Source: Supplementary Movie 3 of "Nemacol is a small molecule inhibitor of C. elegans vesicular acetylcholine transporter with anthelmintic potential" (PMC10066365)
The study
The authors study nemacol-1, a small molecule with a nitrophenyl-piperazine scaffold that came out of their earlier screen for compounds affecting motor activity in the nematode Caenorhabditis elegans. They score how worms move on agar containing the compound, before and after a light touch on the head, and look for its target.

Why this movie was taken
It is one of a set of example movies illustrating the categories used to score movement; a separate movie shows a control worm on 1% DMSO. Here one wild-type C. elegans (young adults were used in these assays) is on solid medium with 60 µM nemacol-1 and 1% DMSO, with a lawn of OP50 E. coli as food, after 80 minutes of exposure. During the movie it is prodded on the head (the scoring method uses a platinum wire). Single greyscale stereomicroscope view, no fluorescent marker. Scale bar 100 µm. No clock is printed and the frame interval is not given; many frames are repeats.

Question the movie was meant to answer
How does a worm on this compound move, before and after it is touched on the head?

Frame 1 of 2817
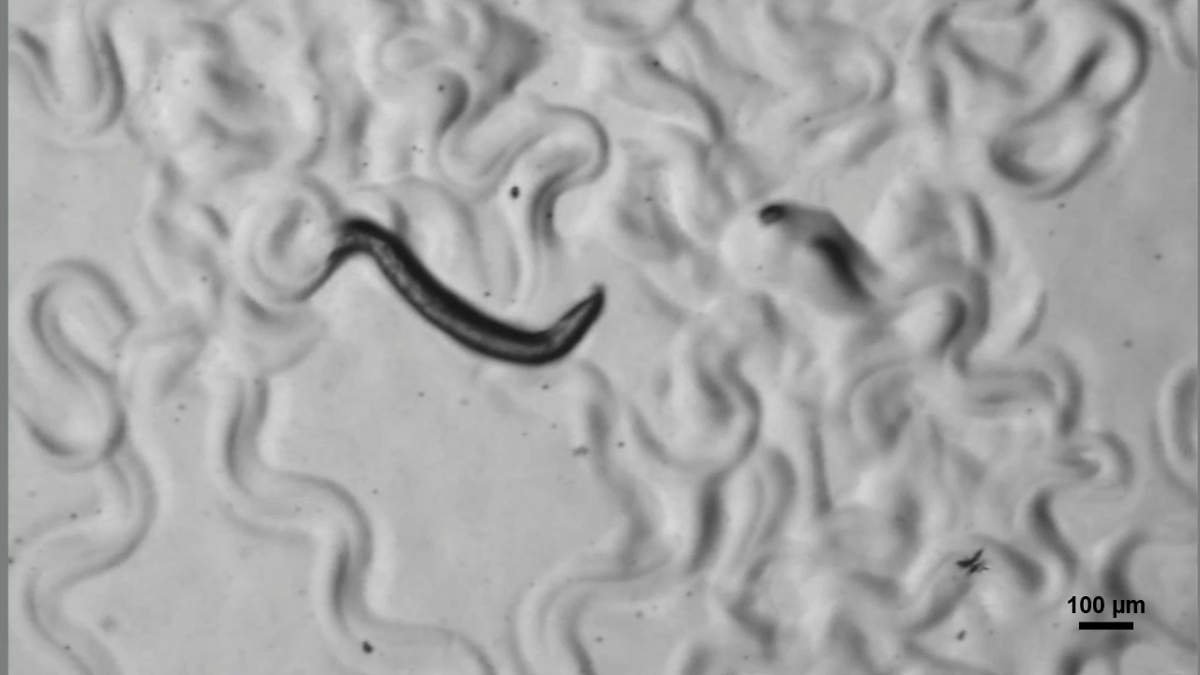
The worm's movement depends on a circuit that bends its body in alternating dorsal and ventral waves. Excitatory cholinergic motor neurons contract body-wall muscle on one side while GABAergic D-type neurons relax the other, and the pressurised cuticle acts as a skeleton. B-type motor neurons drive forward crawling and A-type drive backing. In untreated worms, a head touch excites mechanosensory neurons (ALM and AVM for light touch to the anterior body, others such as ASH and FLP at the nose), which recruit the command interneurons AVA and AVD and trigger a reversal. The prod therefore tests whether that path can still produce coordinated backing after 80 minutes on nemacol-1. A failure could lie in sensation, interneurons, neuromuscular transmission or muscle, so behaviour alone cannot identify the compound's target.

At this moment the worm holds a shallow S, so its muscles are not uniformly slack or contracted along the body, and it is neither coiled nor rod-straight. The thin, tapering end is probably the tail, making the blunter, upturned end the head. Sinuous tracks through the lawn record earlier crawling, though whose, and whether before or during drug action, is unknown. One frame cannot show whether the worm is moving or paralysed.

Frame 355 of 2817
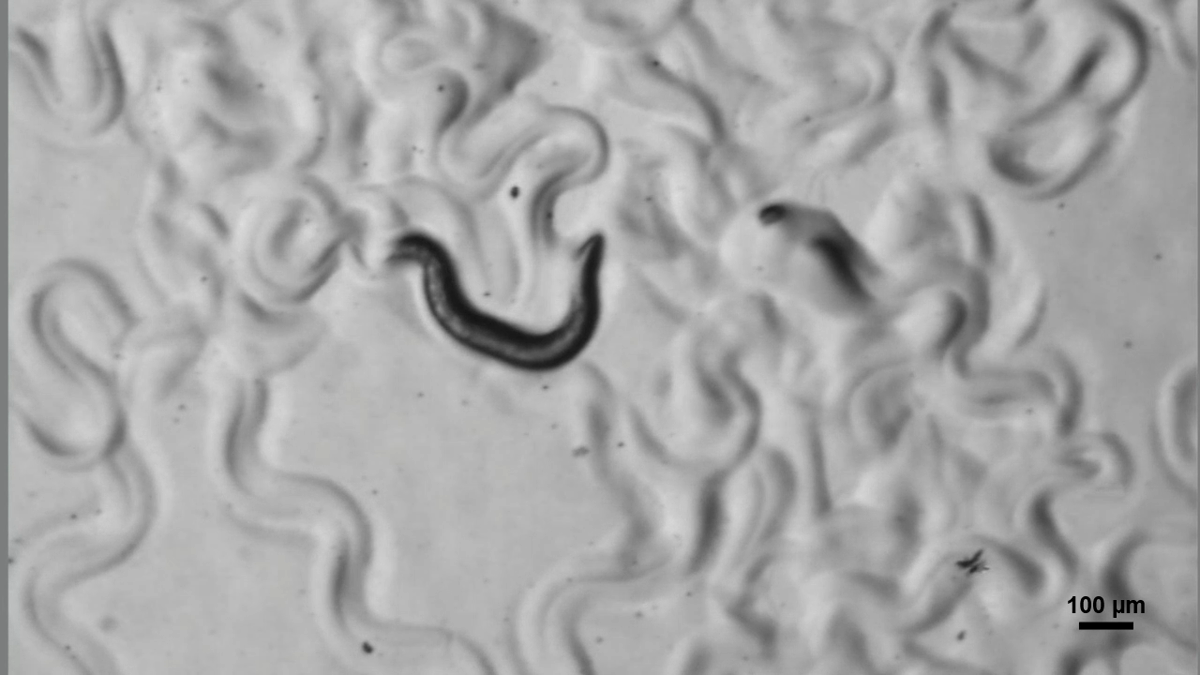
The worm is moving spontaneously before any touch: no wire is in view, yet it slides slowly along its own curve with the blunter, upturned end leading. That end advances and the opposite end withdraws, leaving an empty furrow in the lawn. The mid-body bend deepens but stays almost in place on the agar, as expected when a worm pushes against the substrate through a travelling bend. The trailing end straightens, then hooks into a new bend, so muscles on the two sides are still being driven differently. The body's centre moves only about a tenth of a body length, fastest at the start and more slowly afterwards.

Nemacol-1 has therefore not abolished excitation or contraction here. If the upturned end is the head, this is forward crawling, probably B-type driven; if not, it is backing. Without a frame interval, speed cannot be judged in real time.

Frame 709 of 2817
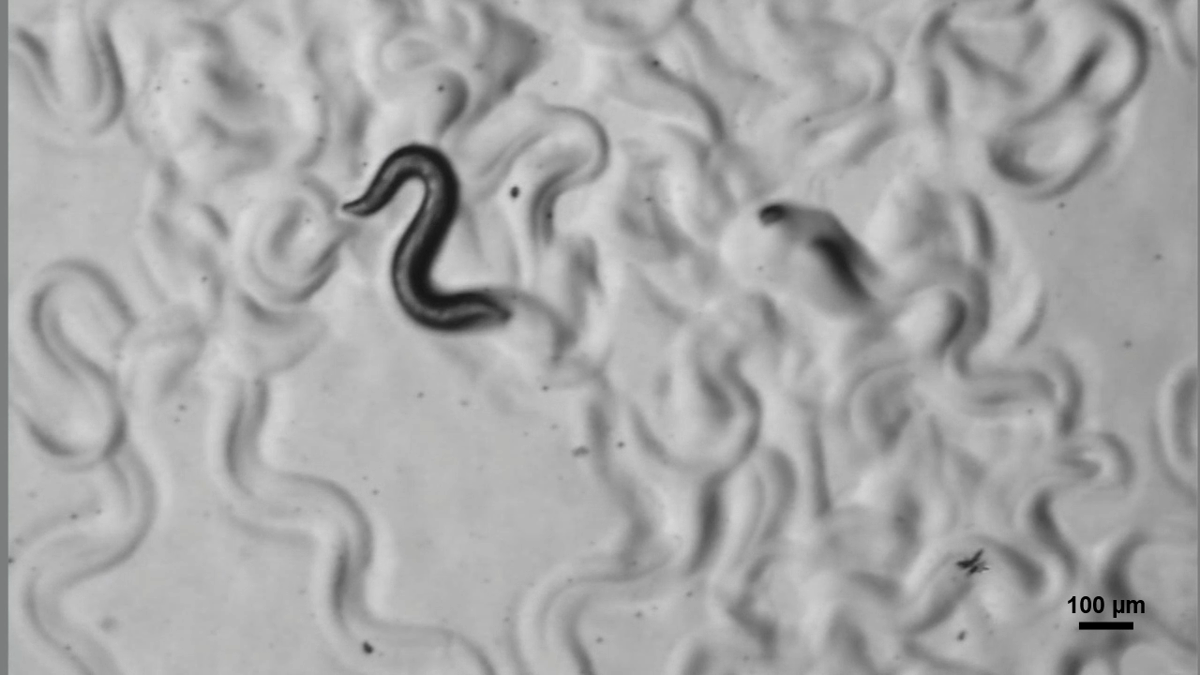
The worm changes direction and backs away in a coordinated run. At first it stays almost in place, while the upturned end swings its tip into a hook and straightens again, like head searching, and a shallow bend forms near the other end. Then, abruptly, the upturned end is pulled down and withdrawn and the opposite end leads. That end lays down two successive deep bends, each staying nearly fixed on the agar as the body slides through it, so the wave now runs from the leading end toward the withdrawing one.

The leading tip now looks finely pointed and the withdrawing end blunt, supporting the first identification of tail and head. If so, this is a reversal, probably driven by AVA and A-type motor neurons, and nemacol-1 has not blocked it here. The new mark in the lawn opens exactly where the head lay as it pulls out, so it is the vacated furrow and not a tool's imprint. No tool enters the field, so a touch did not visibly trigger this reversal; it is probably spontaneous, although a vibration of the plate would leave no trace.

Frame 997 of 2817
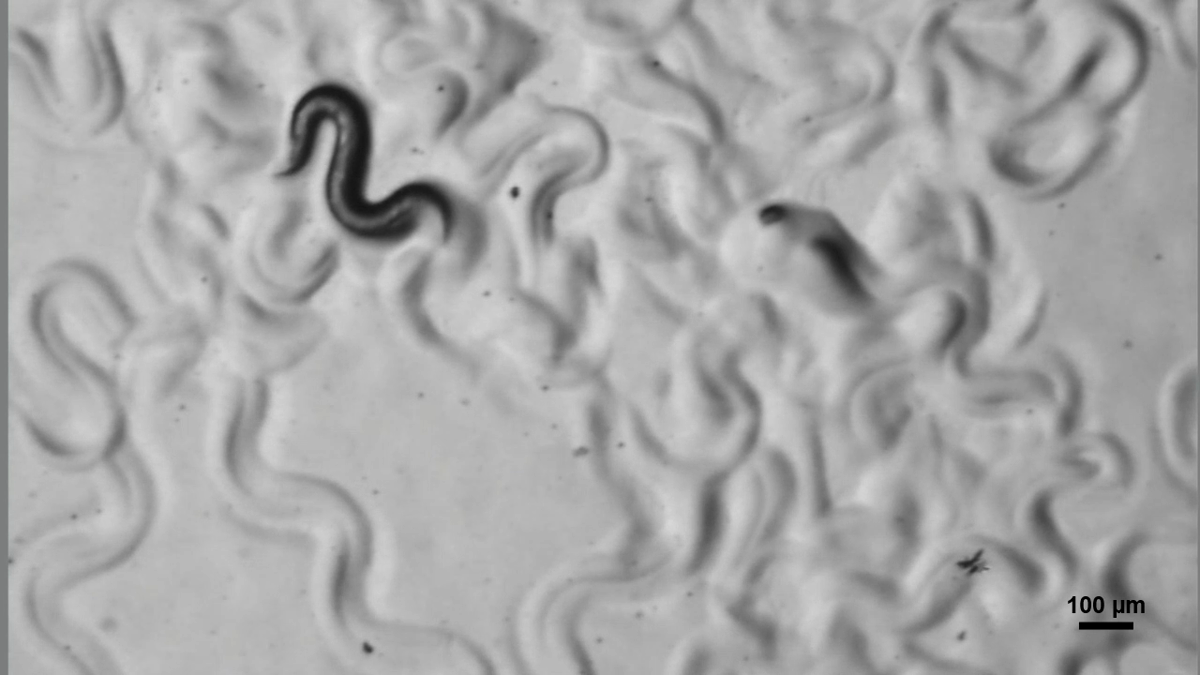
The worm sustains its backing run, so the reversal motor pattern is still generating waves and not just a single withdrawal. The thin-tipped leading end lays down two further bends of opposite curvature, then extends into a third stretch by the end. The bend that began near that end stays almost fixed on the agar while the body slides through it, finishing near the trailing end. Body-wall muscles on the two sides are therefore still alternating in order, probably under A-type motor neurons. Progress looks slower late in the interval.

The trailing end does not simply follow the body's path. It leaves its furrow, sweeps sideways, then curls in, scoring a new groove. Such independent swinging suits a head, and the leading tip now ends in a fine, whip-like point, so the reversal reading is stronger, though both tips look tapered at times. No wire is visible, so the trigger remains unknown. The worm shows no rigid paralysis or coiling here.

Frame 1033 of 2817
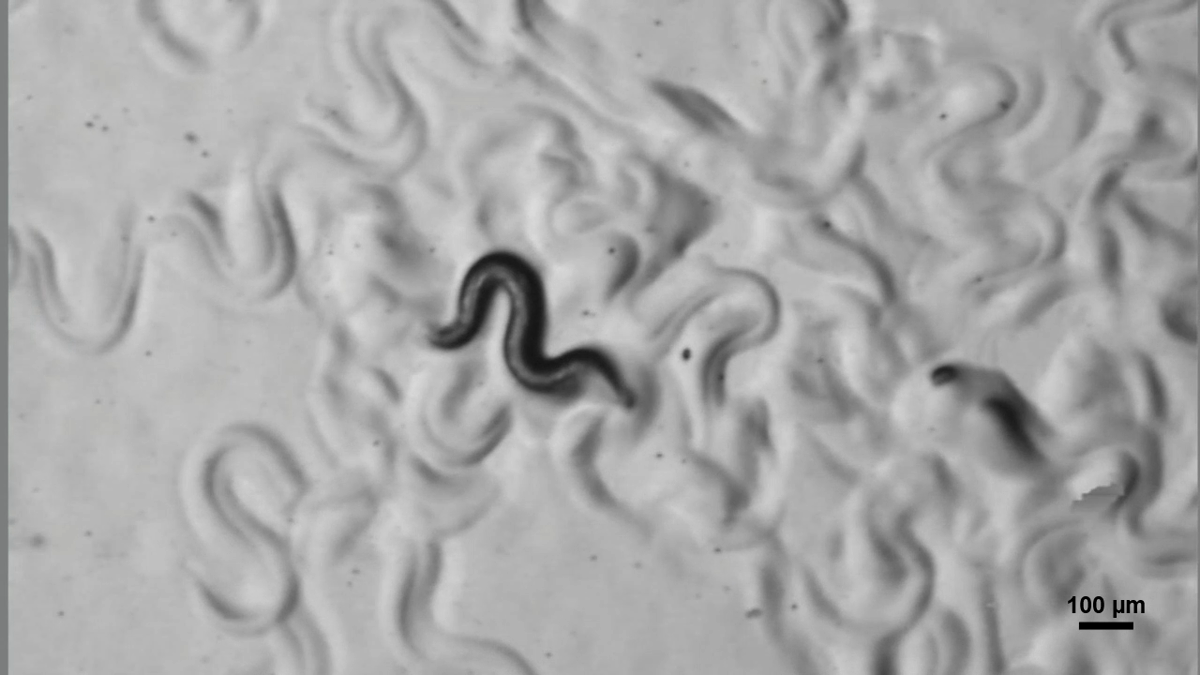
The worm's backing run has all but stalled, and activity is now mostly at its two ends. The whole scene shifts, but that is the plate or view being moved. Measured against marks in the lawn, the large mid-body bends stay nearly fixed and the body barely slides through them. The thin end, probably the tail, first turns its tip outward into a small counter-bend, the last sign of the backing wave. Then the opposite end, probably the head, gradually uncurls from its hook and points outward, while the mid-body keeps its shape.

Muscles near the head can thus still change their drive while the rest of the body holds its posture. This could be a pause between reversal and forward crawling, as in untreated worms, or the compound could be weakening wave propagation; a pause this short cannot separate them. No wire is seen touching the worm, so this is not evidence of a touch response, and forward crawling has not clearly resumed.

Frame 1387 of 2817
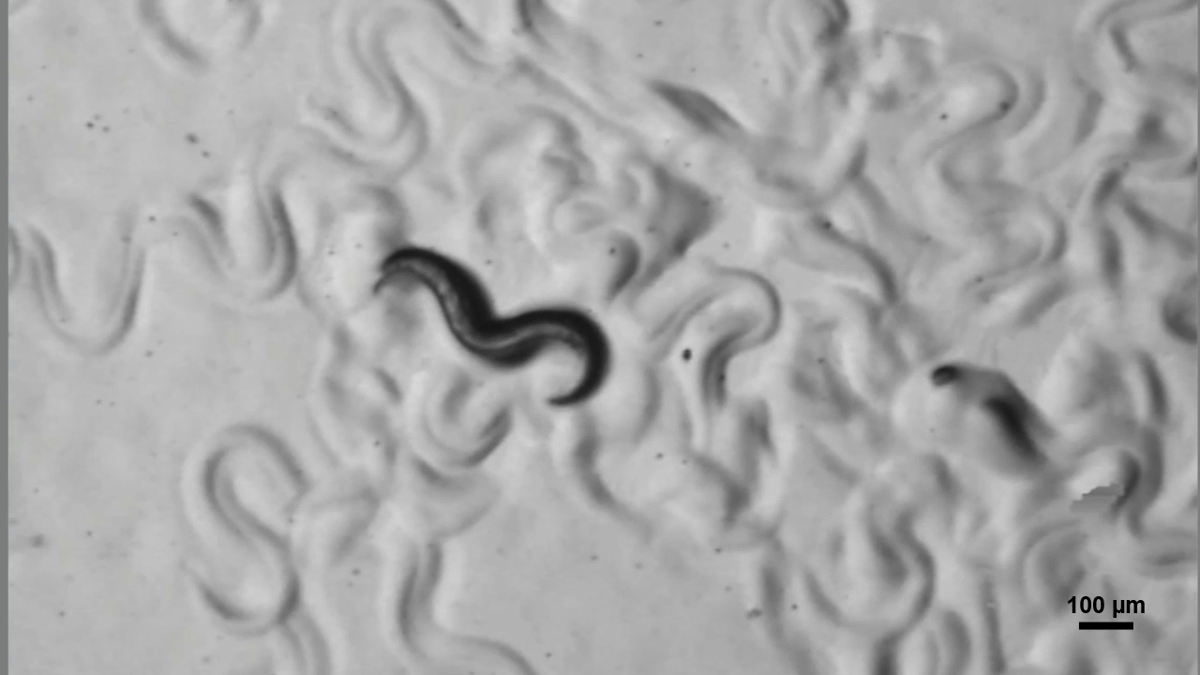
The worm takes up backing again, so the stall was a pause within the reversal pattern, not its end. The thin end, probably the tail, curls tightly upward, opens out and extends, then turns its tip over into an opposite bend. These bends pass in order toward the other end while the body edges tail-first, consistent with A-type motor neurons still contracting the two sides in sequence.

The wave buys little travel. Measured against marks in the lawn, the bends themselves shift headward instead of staying fixed, so the body slips, and net progress is a small part of a body length. The shape changes fastest early, and the body is less sharply bent mid-length by the end. Weaker drive or poor grip could explain this, and nothing here ties it to nemacol-1.

The probable head swings from pointing outward into an inward hook. In untreated worms a deep head bend can end a reversal, but no turn completes here. No wire is visible.

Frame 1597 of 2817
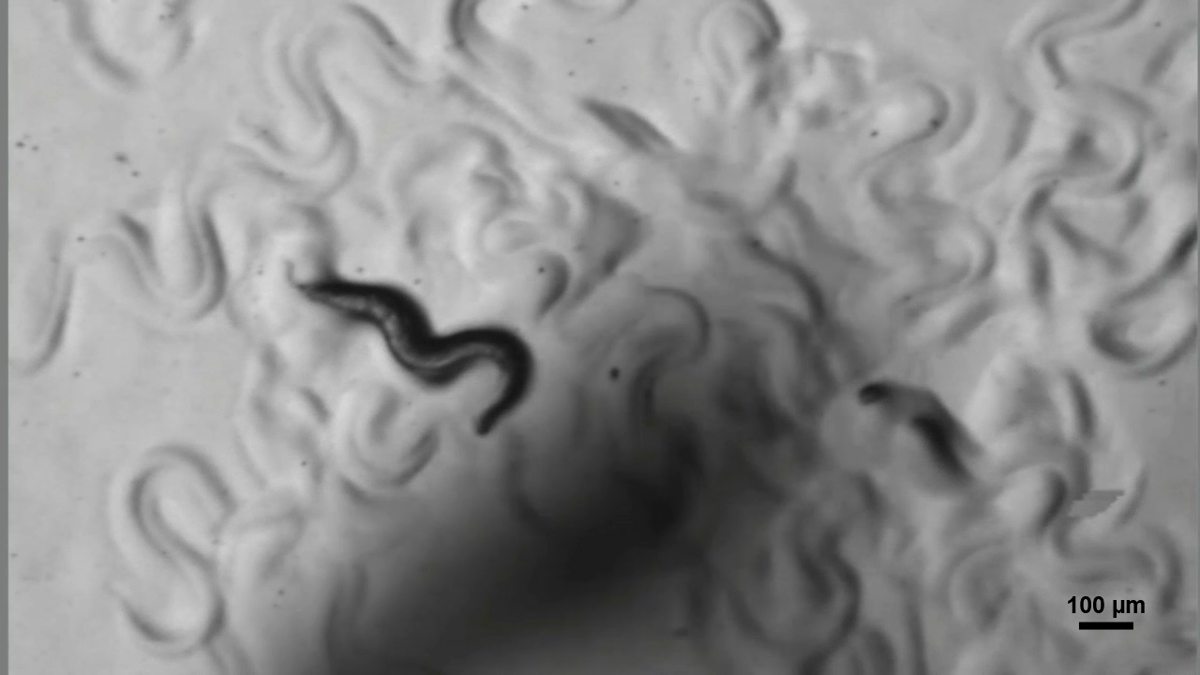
The worm has settled into a near-pause, with the backing pattern showing only at its ends. The probable tail unrolls from its inward curl, straightens and turns its fine tip the opposite way. Muscles there are therefore still switching sides, but measured against lawn marks the mid-body bends stay almost in place, so the switch produces hardly any travel. The probable head first tightens its hook slightly, then opens it late in the interval.

That opening coincides with a large, out-of-focus shadow arriving near the head and a shift of the plate. The shadow is probably the platinum wire or its holder being brought in above the agar, but no contact is visible. The head movement could be spontaneous or a reaction to vibration, so it is not yet a touch response. If this is the first approach, the earlier reversal was probably spontaneous, and this quiet, flexed posture is the state before the prod. A pause also occurs in untreated worms, so it cannot by itself be blamed on nemacol-1.

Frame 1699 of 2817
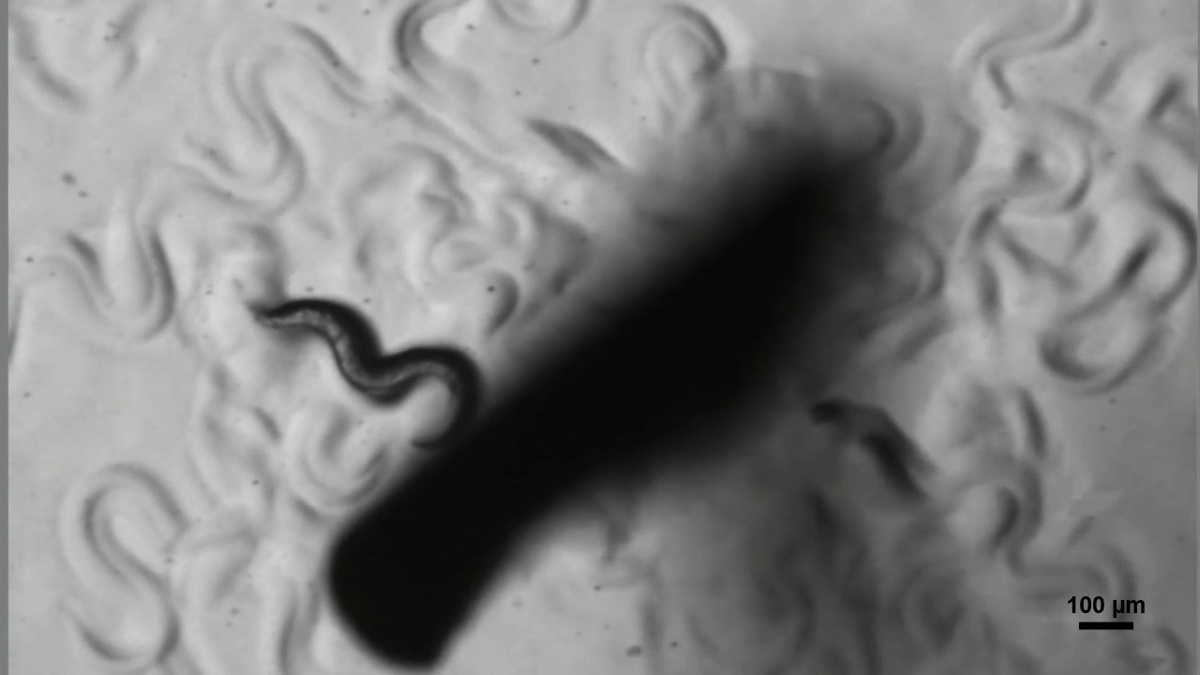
The worm stays nearly parked in its flexed posture while the prodding tool is lowered toward it, so the approach alone sets off no reversal and no forward run. The earlier shadow is now clearly a flat-ended tool. It crosses over the head and draws back alongside it, still partly out of focus and therefore probably above the agar. It hides the head for part of this time, so a brief touch cannot be excluded.

Measured against lawn marks, the mid-body bends and tail hardly shift. The head first keeps pointing outward with only slight tip movements, then reappears curled into a tighter inward hook. Head and neck muscles can thus still change their drive while the body holds its bends. The hook could be spontaneous foraging, or a local response to an unseen touch or to vibration; no wave follows it along the body. If no contact has occurred, this stillness says nothing about whether the touch circuit works.

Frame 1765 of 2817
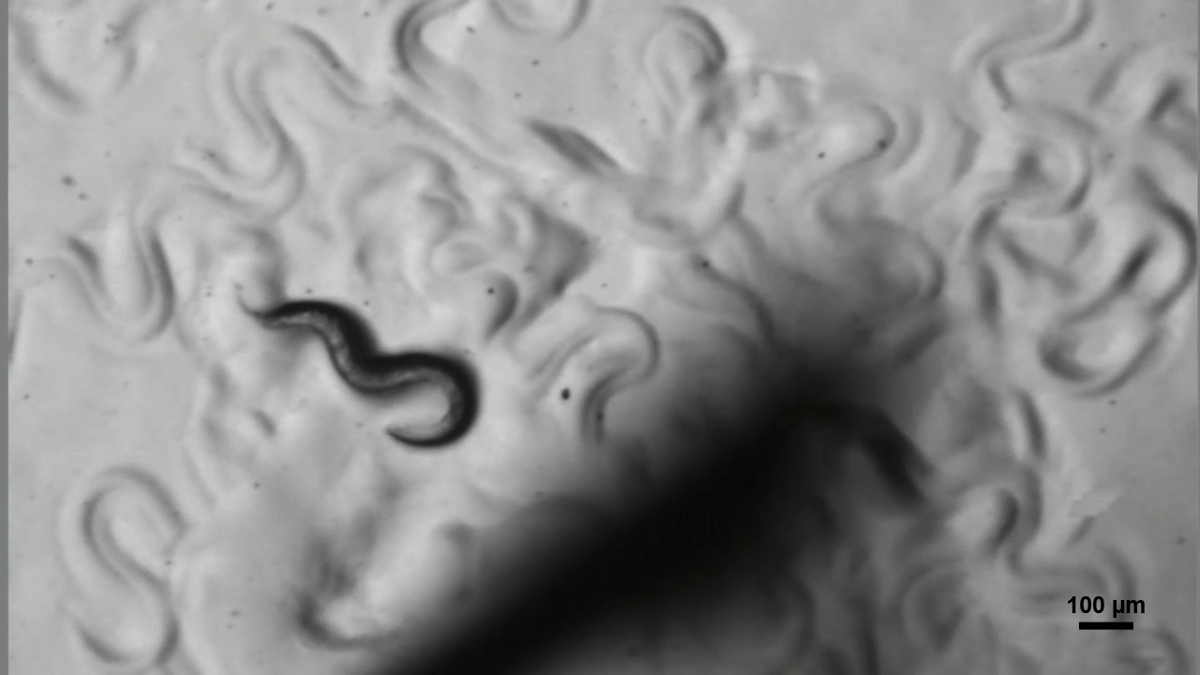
The worm answers the tool's closest pass with, at most, a tighter curl of its head and neck, and it does not back away. The tool sweeps across the probable head and hides it, then withdraws. Its tip now clearly reaches the lawn, ploughing up a rim and leaving fresh disturbance beside the worm, so it is no longer simply held above the agar. Head contact is therefore likely but hidden.

When the head reappears, the hook has closed further and stays closed as the tool leaves. Muscles on the inner side of the bend may be contracting more, continuing the curl that began earlier, or the tool may have nudged the head inward. The mid-body bends stay fixed against lawn marks, and no wave runs along the body.

If the head was touched, the missing reversal suggests a weakened link somewhere from touch sensing to A-type motor drive or muscle. The earlier backing shows that this motor pattern could run, but a missed or weak touch remains possible, as does a delayed response.

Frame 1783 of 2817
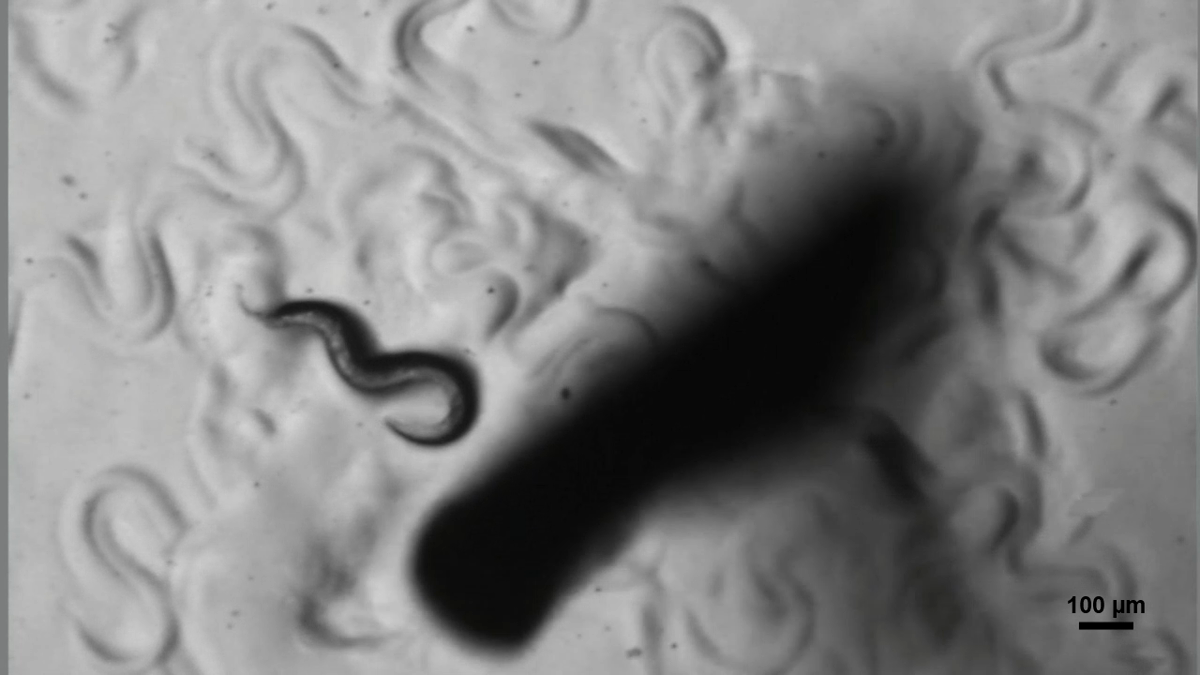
The worm holds its posture as the tool comes back toward the head, and no delayed reversal follows the earlier pass. The mid-body bends and fine tail tip stay fixed against the lawn marks, so no wave is travelling in either direction. Only the tip of the probable head shifts, curling slightly further into its hook. The tool is still clear of the worm, so this small movement is more likely residual activity in head and neck muscles than a push.

The tightly held curl suggests that the muscles on its inner side keep some tone, although a slack body can also keep a bend on agar, so stillness alone does not show active contraction. The tool stops short of the head with a clear gap, so this interval does not test the touch circuit. It seems to be set up for another prod, which would fit the earlier pass having been missed, weak or without effect.

